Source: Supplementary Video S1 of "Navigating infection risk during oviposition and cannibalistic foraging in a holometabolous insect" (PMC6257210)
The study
The authors use behavioural choice assays to test whether Drosophila melanogaster avoid sources of Drosophila C Virus, both as larvae foraging and as adult females choosing where to lay eggs. In the larval assay, about 100 eggs were placed at the centre of a Petri dish of 5% sugar agar, with adult fly carcasses 3 cm away as the only food items besides the agar; the flies are the laboratory stock Oregon R.

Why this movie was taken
It accompanies the larval foraging part, as an example of larvae in a dish with a dead adult fly. Single panel, plain light imaging, no fluorescent marker. The dark winged object at the centre is the adult carcass; the small pale elongated bodies are larvae. The paper does not identify the curled thread below the carcass. Not stated for this movie: carcass sex, whether it was clean or virus-inoculated, exact larval age, frame interval, total duration and scale. About half of the frames are duplicates.

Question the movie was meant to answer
How do larvae move and behave in relation to a dead adult of their own species, and does their distribution around it change over time?

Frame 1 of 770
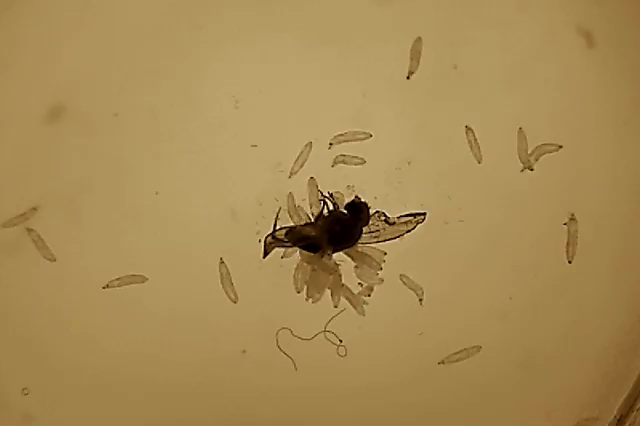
Drosophila larvae are searching for food here, and many have already gathered on a dead adult of their own species. A larva crawls by sending waves of muscle contraction along its body, and it samples by swinging its head, which carries smell and taste organs and the mouth hooks it feeds with. Sugar agar gives energy but almost no protein, so a carcass, with its tissues and microbes, is probably a valuable resource. In other work, nutritionally stressed larvae eat intact adult carcasses (PMC4585850). The carcass could also carry virus that is acquired by eating, so the study asks whether larvae avoid infected sources; whether this one is infected is not stated.

Roughly fifteen to twenty larvae press against the body, most of them on the side opposite the legs, near the thorax and abdomen. Many lie side by side, radiating outward with one end hidden at or under the cadaver, as expected of animals feeding head-in, though a still cannot show feeding. About fourteen others are scattered over the agar, some bent as if turning. Each is roughly half to three-fifths as long as the adult from head to abdomen tip; a full-grown larva outgrows the adult, so these are probably young. Aggregation therefore predates the recording; what remains open is whether larvae stay, leave or join.

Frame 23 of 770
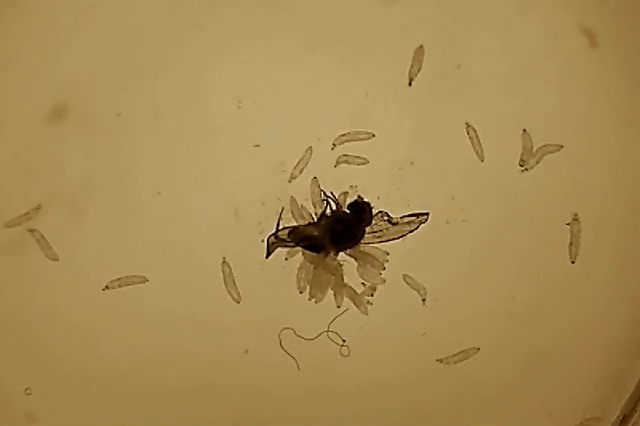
The feeding group is holding its position while a few of the free larvae crawl short distances. The whole field slides slightly, so only motion relative to the carcass counts. By that measure the larvae packed along the thorax and abdomen keep their places, and none clearly joins or leaves. One pale body between the legs and the head shifts a little, as an animal working its front end would, but no feeding movement can be resolved.

On the open agar, the larva farthest out on the leg side advances about a sixth of its length, its darker, pointed end leading. That end is probably the head, with its dark mouth hooks. In other work one peristaltic wave carries a larva about a fifth of its length (PMC9199175), so this is perhaps a single stride. The larva lying off the abdomen on the leg side creeps about an eighth of its length toward the carcass. The larva beyond the thread moves as much, but roughly sideways to the carcass, and most others barely move. There is no collective approach or avoidance yet, and the interval is probably too short to reveal either.

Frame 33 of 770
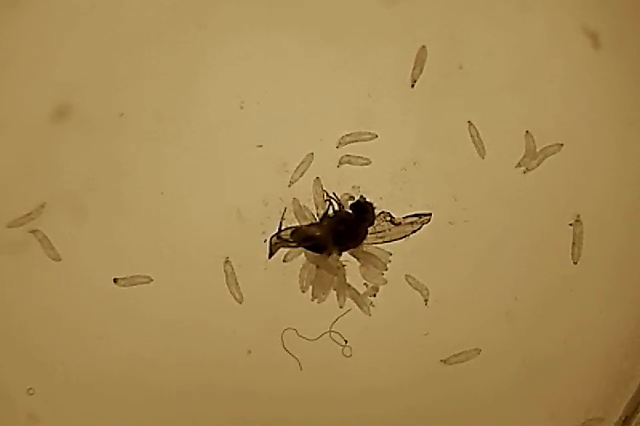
The larvae are mostly adjusting their bodies in place rather than travelling, so the distribution around the carcass holds. Once the whole-field drift is discounted, the free larva beyond the abdomen tip shortens by about a sixth: its far end draws in and turns blunt and darker while the near end hardly moves. Body-wall muscles must be shortening those segments. If that end is the head, it is withdrawing its mouthparts; if the tail, this is the pull-up that opens a forward stride.

In the touching pair on the head side of the fly, one larva swings its end away from its partner while its other end stays anchored. This looks like a head cast, the sideways sweep that in other work lets larvae compare odours and tastes before turning. The larva between legs and head curls more toward the head, and one beside the abdomen exposes slightly more of its body. Both remain at the carcass, so this is probably repositioning, not departure.

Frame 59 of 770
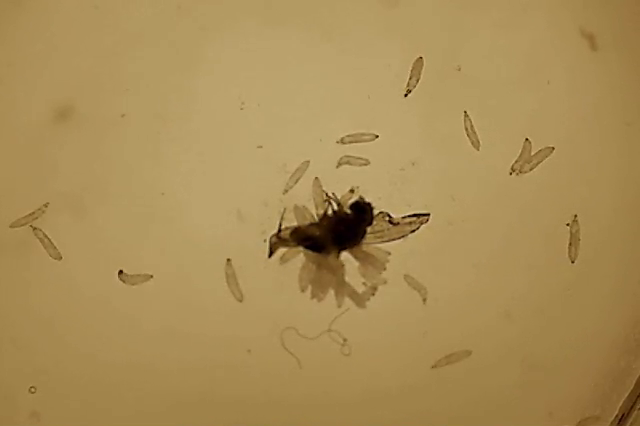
The free larvae now alternate between forward crawling and sampling, while the feeding group shows no turnover, though its edges soften as focus shifts. The larva beyond the abdomen tip anchors its rear, extends its dark-tipped end toward the leg side, then draws it in again, leaving the body bent. Such reaching and bending fits a head cast, so the end that shortened earlier was probably the head, withdrawing.

Several others advance by roughly a fifth of a body length, about what one or two peristaltic waves could produce. The farthest leg-side larva continues with its dark end leading, and the one near the abdomen slides closer to the carcass. The larva beyond the thread again passes sideways, however, and another on the head side moves outward. These mixed headings look like individual search rather than shared attraction or avoidance. Between the legs and head, the curled larva straightens outward but remains at the carcass, so it is probably repositioning.

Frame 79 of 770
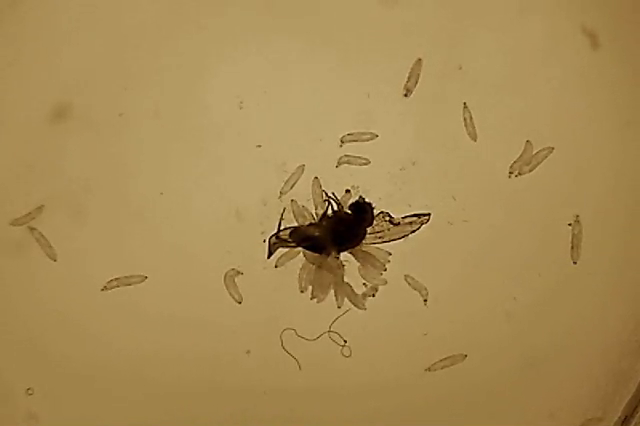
The free larvae are turning sampling into heading choices, and two neighbours now point in opposite directions. The larva beyond the abdomen tip swings its dark-tipped end from the leg side to the thread side, straightens, and lengthens by about a third as its rear follows slightly. That supports a head cast followed by a forward stride, here away from the carcass. Meanwhile, the larva beside the abdomen keeps its far end planted and progressively hooks its near end toward the fly. This is probably odour or taste sampling before a turn, but it has not yet approached.

The larva off the abdomen on the leg side keeps creeping toward the carcass, while those beyond the thread and on the head side hold their previous headings. The feeding group gains and loses no member, but one larva under the folded wing slides outward by about an eighth of its length, so it may be backing out. Sharper focus resolves separate bodies, some with small dark points at their outer ends, this one included. These could be posterior spiracles, the tail breathing openings, which would fit larvae feeding head-in.

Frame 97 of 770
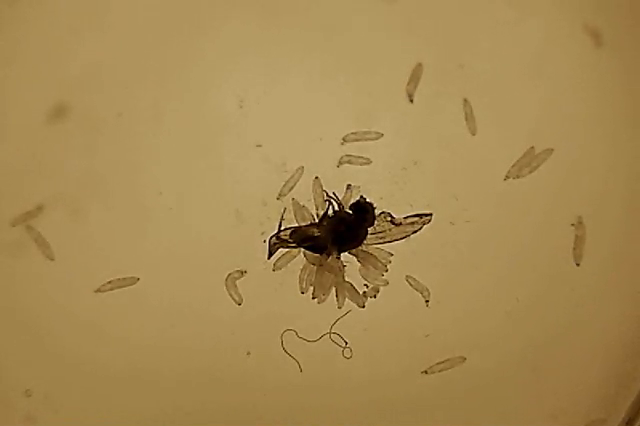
The free larvae are now carrying out the headings they sampled for, while one feeder keeps easing outward from the carcass. The larva beyond the abdomen tip completes a step away from the carcass: its front extends first, then its rear is drawn up, a gain of about a sixth of its length. This bears out the earlier reading of a head cast followed by forward crawling.

The farthest leg-side larva instead advances its dark end in the carcass's general direction, bending as it goes. In the touching pair, the bent larva straightens and slides along its partner toward the wing, dark-tipped end leading. That leading end is the one that swung out earlier, so the swing was a head cast.

Beside the abdomen, the hooked larva reaches slightly further toward the fly without travelling. The larva under the folded wing slips out by another tenth of its length, now with most of its body exposed, though its inner end stays at the fly. The larva between legs and head straightens outward but stays. Individual search still explains the mixed headings on open agar better than shared attraction or avoidance.

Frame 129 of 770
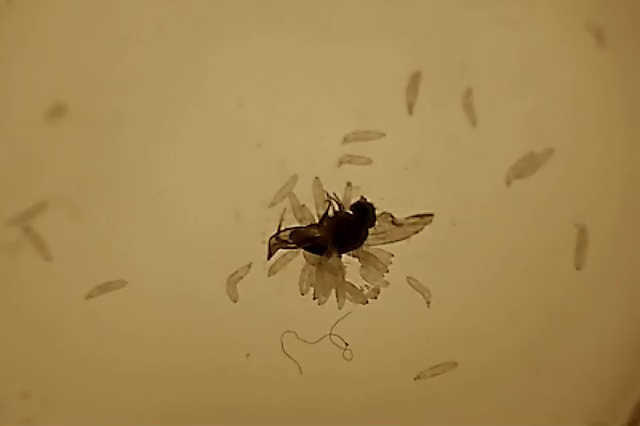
Search on the agar and occupation of the carcass continue side by side, with steady crawling by several free larvae and no clear loss or gain at the fly. The larva beyond the abdomen tip moves another quarter of a body length away from the fly, while the farthest leg-side larva advances about a sixth of a length toward it. That larva's neighbour moves outward, and the one beyond the thread keeps passing sideways. If food odour is guiding them, it is not yet pulling them together.

Beside the abdomen, the hooked larva partly unbends and extends its front toward the fly, its rear following slightly. This fits sampling turning into an approach, though it has not made contact.

On the carcass, two larvae flanking the abdomen push their outer ends farther out while their inner ends stay at the body. The one under the folded wing has been sliding out steadily, which looks like backing out more than a stretch between feeding movements. The other, on the leg side, reaches the free larva that has been crawling in along the abdomen. The two free larvae nearest the legs barely move, so closeness to the carcass alone does not trigger approach.

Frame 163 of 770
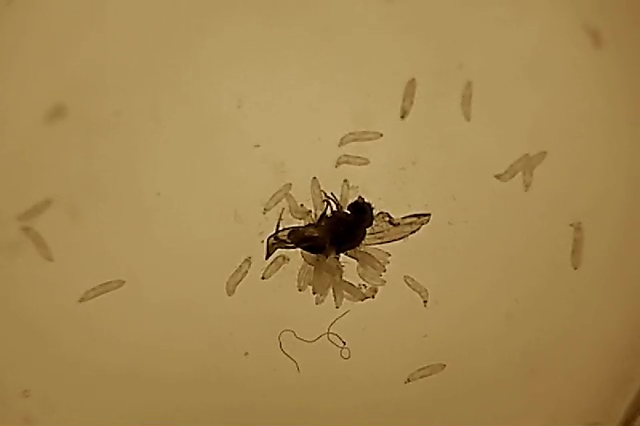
The carcass group is loosening by one member. Of the two larvae whose outer ends were moving out beside the abdomen, the one on the side away from the legs extends its outer end further, then pulls its inner end clear of the body and shortens, leaving a strip of bare agar. This completes a slow, tail-first withdrawal and supports backing out over mere stretching. A dark point marks the trailing outer end, as a tail with its breathing openings would, so the animal had probably been lying head-in. In other work larvae crawl backward to escape aversive stimuli to the head (PMC7605633), but satiety, crowding or brief repositioning could also explain it here. The other one only bends and stays.

Nearby, the formerly hooked larva straightens and strides alongside the abdomen, so its earlier sampling has not led to contact. The farthest leg-side larva keeps approaching while its neighbour heads outward. On the head side, the overlapping pair fans apart into a fork, still touching. The packed larvae along the thorax hold their places, so one withdrawal does not yet indicate dispersal.

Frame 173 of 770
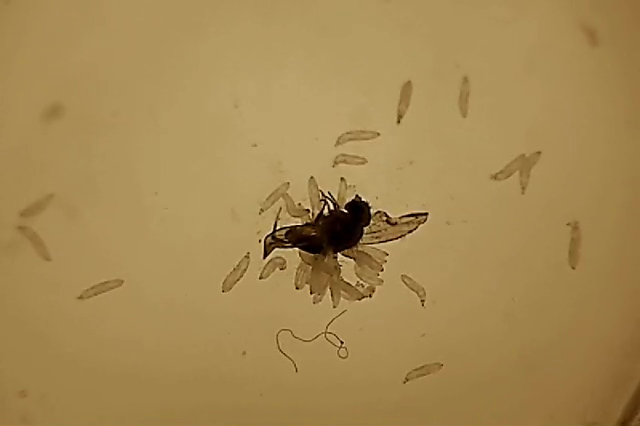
The larva that withdrew from the abdomen is now sweeping its front instead of crawling off. Its outer end stays planted while the freed inner end bends progressively, from a slight crook to a strong hook, away from the abdomen and toward the packed feeders near the thorax. The freely bending end is probably the head, which supports the head-in, backing-out reading. In other work, head sweeps let a larva sample odour on either side before it commits to a turn (PMC4657977). Whether it will leave or re-enter elsewhere is still open.

Beside it, the formerly hooked larva lengthens toward the abdomen tip without making contact. The farthest leg-side larva pushes its dark-tipped, narrowed front toward the carcass, its rear following only slightly, probably the extension phase of a stride, while its neighbour still creeps outward. The head-side fork holds, and no other feeder clearly joins or leaves.

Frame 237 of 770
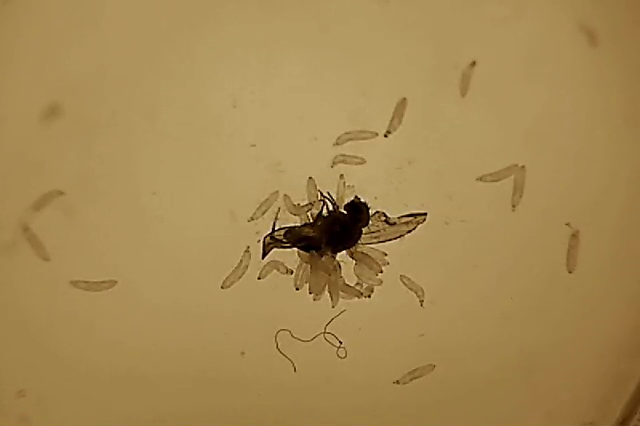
The larva that withdrew from the abdomen is probing its way back toward the feeders. Its outer end stays planted while its freed front straightens out of the hook and stretches until the darker tip is close to the edge of the packed group. This favours brief repositioning over satiety or departure, though it has not rejoined.

Between the legs and abdomen, the curled larva bends its inner part into a U toward the legs and remains there. The free larva that touched it crawls on, its narrow dark-tipped end leading along the leg side of the abdomen toward the abdomen tip, so the contact breaks because it passes by.

On open agar, the larva beyond the abdomen tip shortens and swings its dark end toward the leg side, then straightens on a new heading, still away from the fly: a head cast resolved into a turn. The approaching leg-side larva gains over a third of its length and nearly meets another larva, while its neighbour goes outward. The head-side fork slides almost apart, one member moving carcass-ward. Most packed feeders stay put, so the aggregation persists amid individual search.

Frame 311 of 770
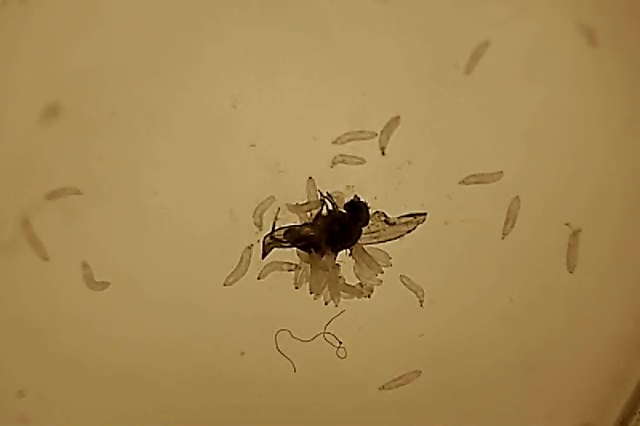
The feeding group is regaining its wandering member at its edge, which favours brief repositioning over dispersal. The larva that withdrew from the abdomen first shortens, then unfolds its arch and lengthens, its outer end still planted, until its front touches the packed feeders; contact is clear, feeding is not. Between the legs and head, another larva reaches outward, shows a dark tip at its outer end, then quickly folds that tip back against the fly. That end is probably the head, so not every larva at the carcass lies head-in.

On open agar, the larva beyond the abdomen tip stops its outward run, shortens, and swings its dark end about a right angle toward the leg side, another head cast. The approaching leg-side larva bends its front around its neighbour and advances carcass-ward. The free larva that had crawled along the leg side of the abdomen curves its front in toward the abdomen tip, a turn that keeps it beside the carcass. The head-side pair separates, one approaching, the other passing sideways; others still crawl away or past. Local attraction is plausible, but there is no collective convergence.

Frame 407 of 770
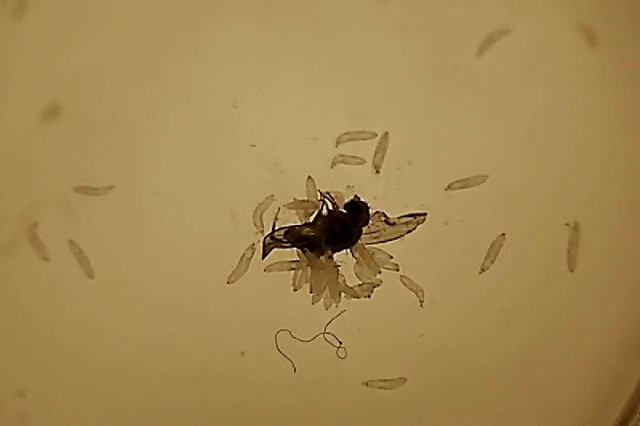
The feeding group is now completing a return as nearby searchers drift closer. The larva that had backed off the abdomen flattens its arch and draws in its long-planted outer end, so its whole body shifts toward the packed feeders. Contact has become re-entry at the group's edge, supporting brief repositioning, though feeding stays hidden. Most packed feeders hold their places, but one near the wing base slides outward by about a fifth of its length.

On the leg side, the approaching larva clears its two nearly motionless neighbours and advances almost half a body length, dark end aimed at the fly's head. One head-side larva gains about a third of a length toward the wing; the other travels nearly a full length, curving slightly inward. A larva beyond the abdomen makes about three-quarters of a length carcass-ward, but its neighbour straightens after its head cast and runs half a length mostly across, and slightly away. The farther leg-side larva also bends and turns while still heading away. Two others wait within a fraction of a length of the abdomen tip.

More animals now close in than before, so weak odour attraction is plausible, but none of these newcomers reaches the fly and chance headings remain possible.

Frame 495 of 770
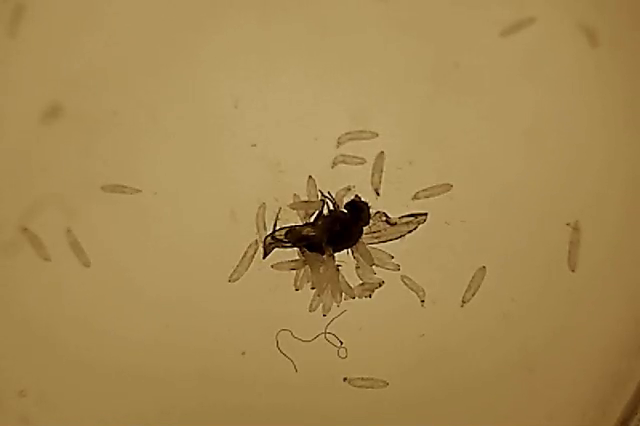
Search on the open agar is increasingly directed inward, and the carcass gains its first arrivals at the abdomen tip. The larva that had crawled in along the leg side of the abdomen straightens and brings its front against the folded wing there. The one that hooked and strode up from the other side stops with its front touching or nearly touching the same spot. Both began on open agar, so local attraction gains support, though contact with a wing is not feeding.

The leg-side larva advances another half body length in steady small steps, its dark end now well within a body length of the fly's head. A head-side larva covers about three-quarters of a length toward the head and wing, and one beyond the abdomen gains about two-thirds carcass-ward. Three animals holding such headings strengthen the case for odour guidance, probably at short range, but none of these three has reached the fly. The other head-side larva still passes largely sideways, the one beyond the thread does too, and the farther leg-side larva leaves.

Among the packed feeders, some outer ends push slightly outward while one near the wing base draws inward by about a fifth of its length. Crowding or changes in feeding position could explain this; no feeder clearly departs.

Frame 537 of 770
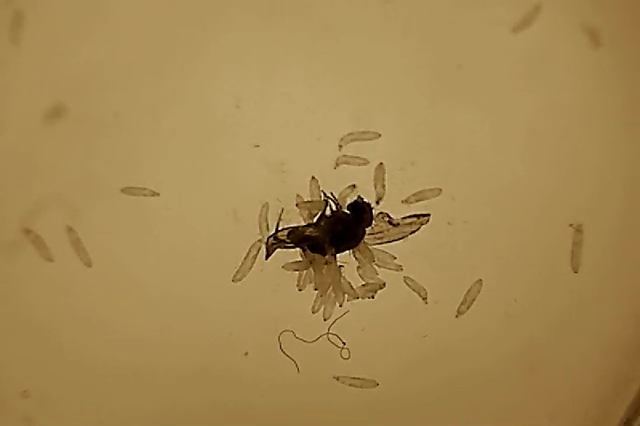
The searchers heading inward keep closing on the carcass, but none clearly reaches it. The larva beyond the abdomen gains about two-fifths of a body length and the one approaching from the head side about a third. The leading leg-side larva adds roughly a fifth in small steps, bringing its dark end beside the fly's head. Their persistent inward courses strengthen the case for short-range odour guidance, although its two nearby neighbours still do not respond. The two arrivals at the abdomen tip stay where they stopped.

The farther leg-side larva hooks its front sharply, then straightens on a slightly different heading that is still outward. This looks like a head cast resolved into a turn, without attraction. The other head-side larva and the one beyond the thread keep passing.

The larva that had backed off the abdomen and returned now slides inward by a fraction of its length, tucking further into the group, so its absence was temporary. The larva between legs and head straightens outward again with its dark tip exposed, probably repositioning. Near the spread wing, a long-idle larva swings its pointed end slightly, so it is alive although it goes nowhere. No feeder clearly departs.

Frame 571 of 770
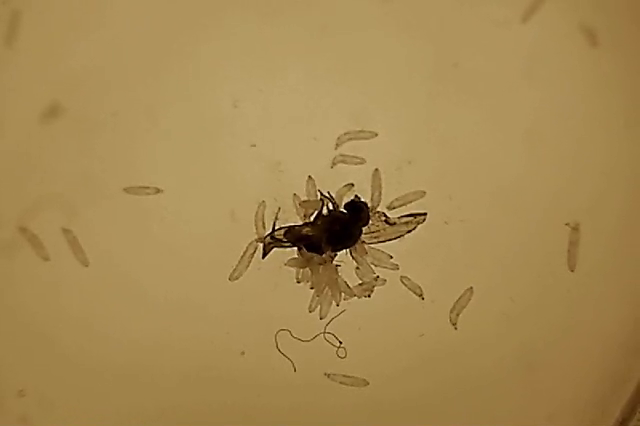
The carcass gains another newcomer from the open agar, this time at its head end. The leading leg-side larva advances a further sixth or so of its length in small steps; its dark tip first turns toward the edge of the fly's head, then pushes into the gap between the head and the base of the spread wing. This completes a long, persistent approach and strengthens the case for short-range odour guidance, but contact is not proof of feeding, and a chance encounter remains possible. The head-side larva gains about a third of a length and brings its front to within about a sixth of a length of the wing's leading edge, while the one beyond the abdomen creeps a little closer.

Attraction is still not shared. The other head-side larva crawls past, then abruptly bends its leading end in what looks like a head cast, without turning toward the fly. The one beyond the thread also passes, the farther leg-side larva keeps leaving, and several others stay still.

The larva that returned to the abdomen tucks further inward, and the rest hold their places, so the group is gaining at its edge without a visible loss.

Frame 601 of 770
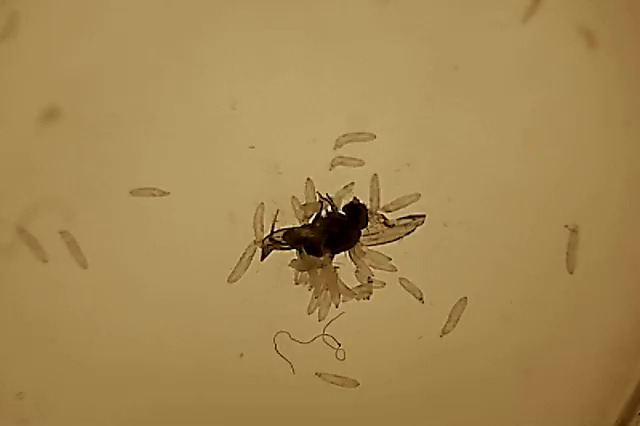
The newcomer beside the fly's head is staying put, so its long approach has ended in an arrest at the carcass rather than a brush past. Its front rests over the wing base next to the head with almost no further advance. In other work larvae travel shorter distances on nutritious food (PMC9822246), so it may be sampling or starting to feed, but no mouth movement resolves.

The larva beyond the abdomen gains another fifth of a length inward, while the one from the head side creeps over its last short gap until its front all but touches the wing. The other head-side larva unbends and strides about a quarter of a length obliquely outward. Its bend thus ended in a turn away, showing that sampling near the fly need not produce approach. The larva beyond the thread keeps passing, and its two leg-side counterparts stay idle.

Beside the abdomen, the larva that had backed out and returned slides almost wholly among its neighbours, so it is again a full member of the group. Near the wing base, a dark-tipped end emerges among touching larvae, probably repositioning in a crowded patch; no feeder leaves.

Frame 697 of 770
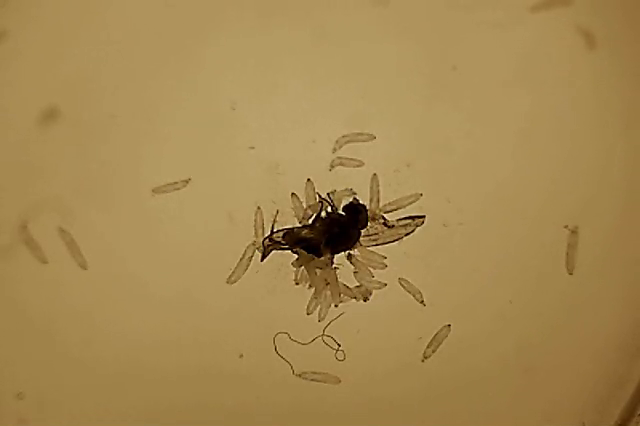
The newcomers are staying at the carcass while search outside remains individual. The larva at the fly's head and the one at the wing edge hold their places, supporting arrest at a food source over chance passing, though feeding is still unresolved.

The larva beyond the abdomen advances about half a body length, but its front veers toward the leg side, so its inward course is loosening. The head-side passer travels about three-quarters of a length past the fly without turning in. The larva beyond the thread briefly bends its front, then straightens and keeps passing, probably a head cast that did not redirect it. A distant leg-side larva folds into a sharp V and swings onto a new course, which looks like a reorienting turn.

Between legs and head, the larva quickly folds its outward-reaching end back against the fly's head and stays curled, while another near the legs extends outward. Feeders near the wing base shift inward slightly. No feeder clearly leaves, so this is probably repositioning.

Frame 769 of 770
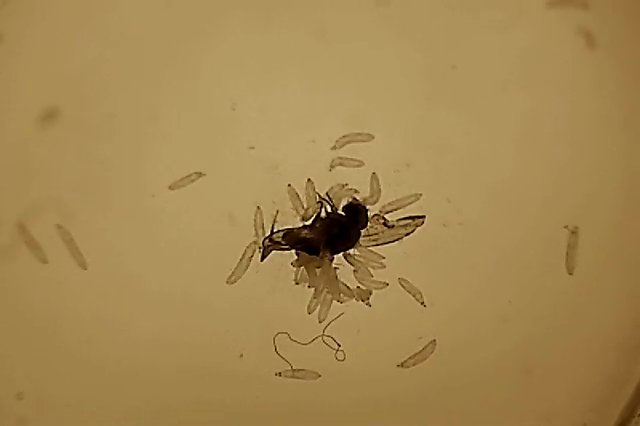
The newcomer beside the fly's head has moved from arrest to local probing: after holding straight with its front over the wing base, it pulls that front free, swings it through roughly a right angle onto the fly's head, and keeps the hook while its outer end stays put. This fits tasting or seeking a new feeding site, though no mouth movement resolves. The larva at the wing edge holds, as do the two at the abdomen tip.

On open agar, the head-side passer hooks its front, then straightens along it, a head cast resolved into a turn. It now curves around the carcass toward the thread side rather than straight away. The larva beyond the abdomen gains about two-fifths of a length, still veering leg-ward, and the one beyond the thread passes on by a similar amount.

Near the legs one feeder extends outward, and those near the wing base shift, but none leaves. The recording thus ends with a persistent aggregation, enlarged at its margins by four arrivals: two at the abdomen tip, one at the head and one at the wing edge, amid individual search. Short-range attraction is plausible, but virus avoidance cannot be judged without infection status or a comparison.

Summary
Fly larvae here search individually with crawling strides and head sweeps, and they tend to stop at a carcass, a likely source of protein and microbes. About fifteen to twenty already pressed against the dead adult at frame 1, mostly on the side away from its legs, and that packed group persisted to frame 769. Its edge was dynamic: one larva backed slowly out from under the folded wing from frame 1 onward, was free by 163, swept its front, touched the feeders again by 311, re-entered the edge by 407 and lay almost wholly among its neighbours by 601. On open agar, larvae stretched, bent and set off on new headings (frames 59–97, 237). Four larvae from the agar arrived. Two stopped at the abdomen tip by frame 495. One from the leg side crawled in persistently, reached the gap between head and wing base by 571, and swung its front onto the head by 769. A fourth reached the wing edge about frame 601. Others passed, left or hardly travelled. Feeding itself was never resolved.

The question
The movie answers this partly. Larvae behave as if the carcass is a place to stop: the packed group persists from frame 1 to frame 769, a larva that backed off returns (frames 163–601), and all four newcomers remain (frames 495–769). The distribution changes only modestly, from fifteen to twenty animals at the fly to about four more. There is no mass approach or dispersal, and headings outside stay mixed, so attraction at a distance is plausible but unproven. How the group first formed is not shown. Virus avoidance cannot be judged, because infection status is unstated and no alternative carcass is in view.

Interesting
First, packed larvae lie side by side with outer ends exposed, many bearing a dark point that is probably the posterior spiracles. The larva that backed out supports this: the end it freed swept like a head, while the dotted end stayed outermost. At least one larva, between legs and head, lay the other way round. Crowded larvae in semi-liquid food dig together in clusters (PMC7392940), their posterior spiracles generally aligned (PMC13395988). I am fairly confident of the head-in posture, less of cooperation. Test: image mouth hooks at high magnification and compare intake per larva in small and large groups.

Second, four free larvae, two near the legs and two on the spread-wing side, hardly travel while others crawl past. Three of them still bend or extend their fronts (for example frames 311–341, 495–537 and 601–769), so they are alive; only one near the legs shows no visible change. They could be moulting, satiated or weak, and the cause is not shown. Test: touch them, stage their mouth hooks and track them for hours.

Third, the group favours the side of the thorax and abdomen away from the legs. An opening, softer cuticle or leaking fluid there may draw larvae, or early arrivals may attract others; this is a guess from one carcass, and the four later arrivals stopped at other sites. Test: rotate or puncture carcasses at defined sites and score settlement.

